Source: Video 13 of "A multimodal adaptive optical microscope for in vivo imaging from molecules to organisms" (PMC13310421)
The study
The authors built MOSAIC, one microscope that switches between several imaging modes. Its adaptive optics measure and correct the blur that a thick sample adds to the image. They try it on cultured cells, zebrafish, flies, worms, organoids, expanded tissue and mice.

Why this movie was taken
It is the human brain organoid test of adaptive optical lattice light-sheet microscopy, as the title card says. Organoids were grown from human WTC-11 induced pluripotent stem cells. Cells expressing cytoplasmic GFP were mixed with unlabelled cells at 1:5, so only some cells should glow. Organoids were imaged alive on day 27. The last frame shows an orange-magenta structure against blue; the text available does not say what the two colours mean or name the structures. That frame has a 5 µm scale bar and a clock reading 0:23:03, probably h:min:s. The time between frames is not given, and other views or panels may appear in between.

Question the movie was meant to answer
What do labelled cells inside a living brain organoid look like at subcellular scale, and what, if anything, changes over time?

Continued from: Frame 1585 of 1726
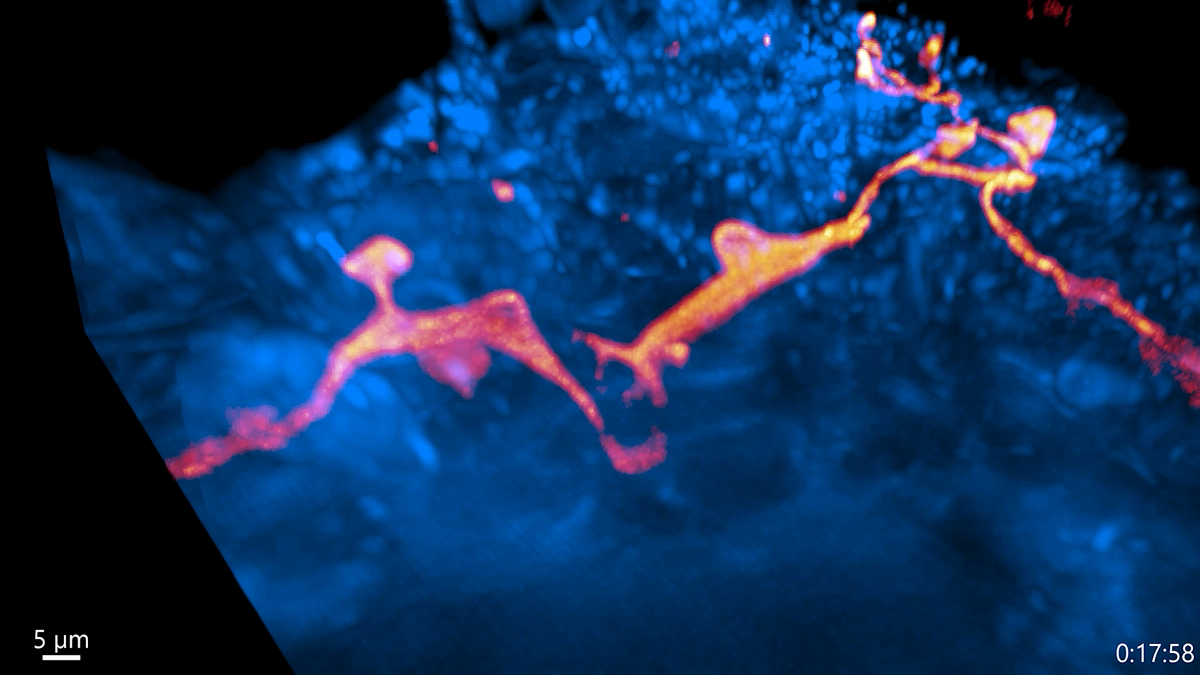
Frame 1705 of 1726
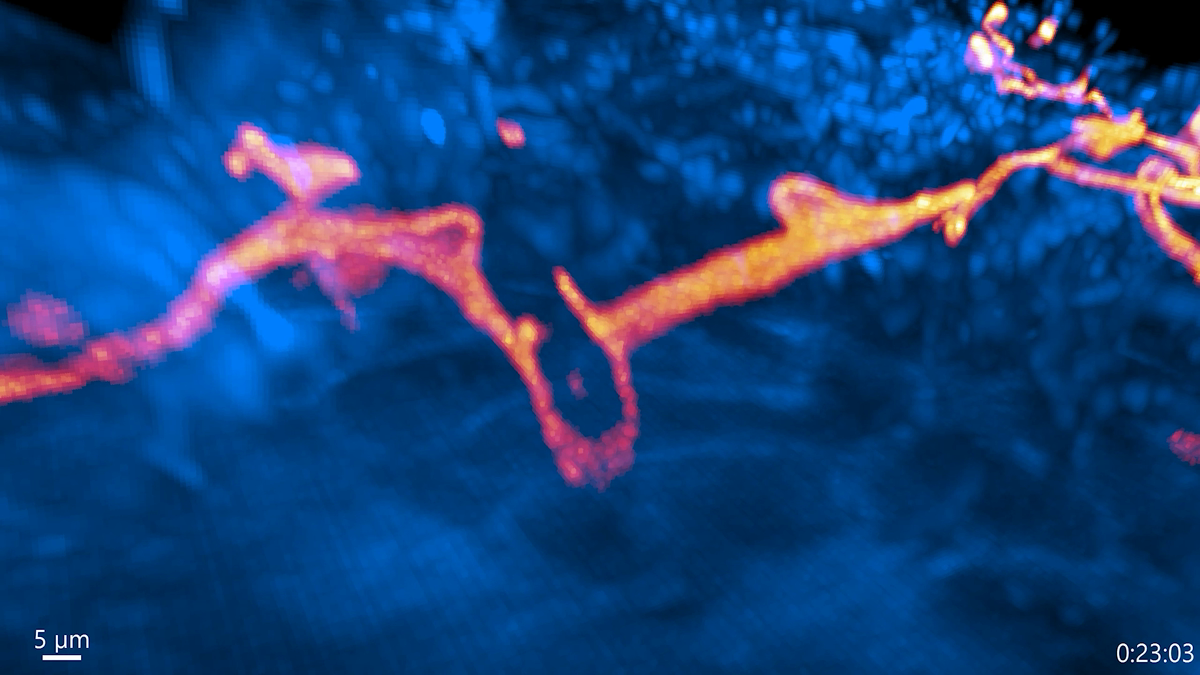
Two GFP cells keep making and losing a thin bridge until it appears to hold. The spindle's frayed tip consolidates into one tapered spike and one downward branch. By 0:19:10 this branch meets the neighbour's foot through a faint, beaded strand. The strand breaks by 0:19:51 and the gap lasts past 0:21:01; a continuous U is present at 0:21:17, a slit opens at its base from 0:22:21, and it is whole again from 0:23:03. Such make-and-break linking fits exploratory, actin-driven protrusions that adhere only weakly, but GFP cannot distinguish adhesion from overlap. A very thin link could also persist while its cytoplasm drains and refills, making these two parts of one cell.

A second encounter happens beside it. The spike ends in a hook with a bright, club-like tip lying against the neighbour's arm from 0:21:46; by 0:22:21 the spike is straight again and an equally bright knob sits on that arm, shrinking by 0:23:03. A piece may have been handed over, or the knob may be the arm's own bleb seen in projection.

The neighbour's stalked knob widens into a two-armed head whose side arm extends by 0:20:48, then curls back. The spindle's flank lobe persists, unlike a rapidly cycling bleb. Mitochondria marked by MitoTracker remain mostly round, so local protrusion continues despite probable stress.

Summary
At this organoid's periphery, GFP-filled processes lie among mostly unlabelled cells and cross at a central knot; dense tissue fills its centre. A forked, neuron-like cell and a growth-cone-like palm on a shaft over 100 µm long suggest young neurons, though no marker proves identity. Microtubules presumably support the long shafts while actin and myosin reshape their edges.

Over 13 minutes (0:00:00–0:13:11), the peripheral scaffold stayed in place while palms lost spikes, shrank and did not clearly advance, one process became beaded, and the forked cell's webbed triangle compacted after about six minutes. A growth-cone spike touched a neighbouring process, then withdrew. In the centre, one cell blebbed for about 32 minutes without breaking up; one bleb swelled and shrank between 0:30:57 and 0:31:59. Elsewhere, a strand between two GFP cell parts formed and broke repeatedly before a U-shaped bridge was present at 0:23:03. Mitochondria became somewhat rounder in parts of both regions, with many rods left at the periphery and haze with dots late in the centre. Partial fragmentation or swelling, perhaps from imaging stress, is likely, but bleaching could explain the haze.

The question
The movie answers partly. Sparse GFP shows bodies, forked trunks, spiky palms and filopodia (frames 441, 733), a lobed blebbing cell (frame 1201), and a bridge between two bodies (frame 1705). MitoTracker resolves individual mitochondria in unlabelled neighbours.

Over minutes, cell edges change much more than cell positions: palms contract (frames 697, 849), a spike touches and lets go (frame 849), a bleb inflates and retracts (frame 1441), and a link forms and breaks (frames 1585, 1705), while main shafts persist. The movie shows no clear net growth, migration or division. Cell types, synapses and true contact remain unresolved, because GFP shows only cytoplasm and the view often rotates, crops and restarts.

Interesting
1. Mitochondria become rounder in parts of both regions as peripheral palms contract, but not around the forked cell. Shared light or dye stress could drive both; in other cells, illuminated MitoTracker dyes make mitochondria swell and round (PMC8161535). I am fairly sure of a partial shift, less sure of its size because the view rotates, and unsure of the cause. Lower light doses, dye-free mitochondrial reporters and a membrane-potential probe would test it.

2. One central cell blebs for half an hour while keeping its GFP. This could be sustained stress, early apoptosis or bleb-driven motility. I am confident that it blebs, but unsure why. A caspase reporter, annexin V and longer tracking would separate these fates; blocking ROCK or myosin would test whether contraction powers it.

3. A strand links the spindle to its neighbour's foot at about 12 minutes, again at 0:19:10 and 0:21:17, breaking each time before it is whole at 0:23:03. It could be weak adhesion made and lost, one thin link draining and refilling, or overlap in depth. I am confident the signal joins and parts repeatedly, but not that two cells touch. Two-colour membrane labels, fixed-angle volumes and photoactivated GFP would test contact and cytoplasmic continuity.

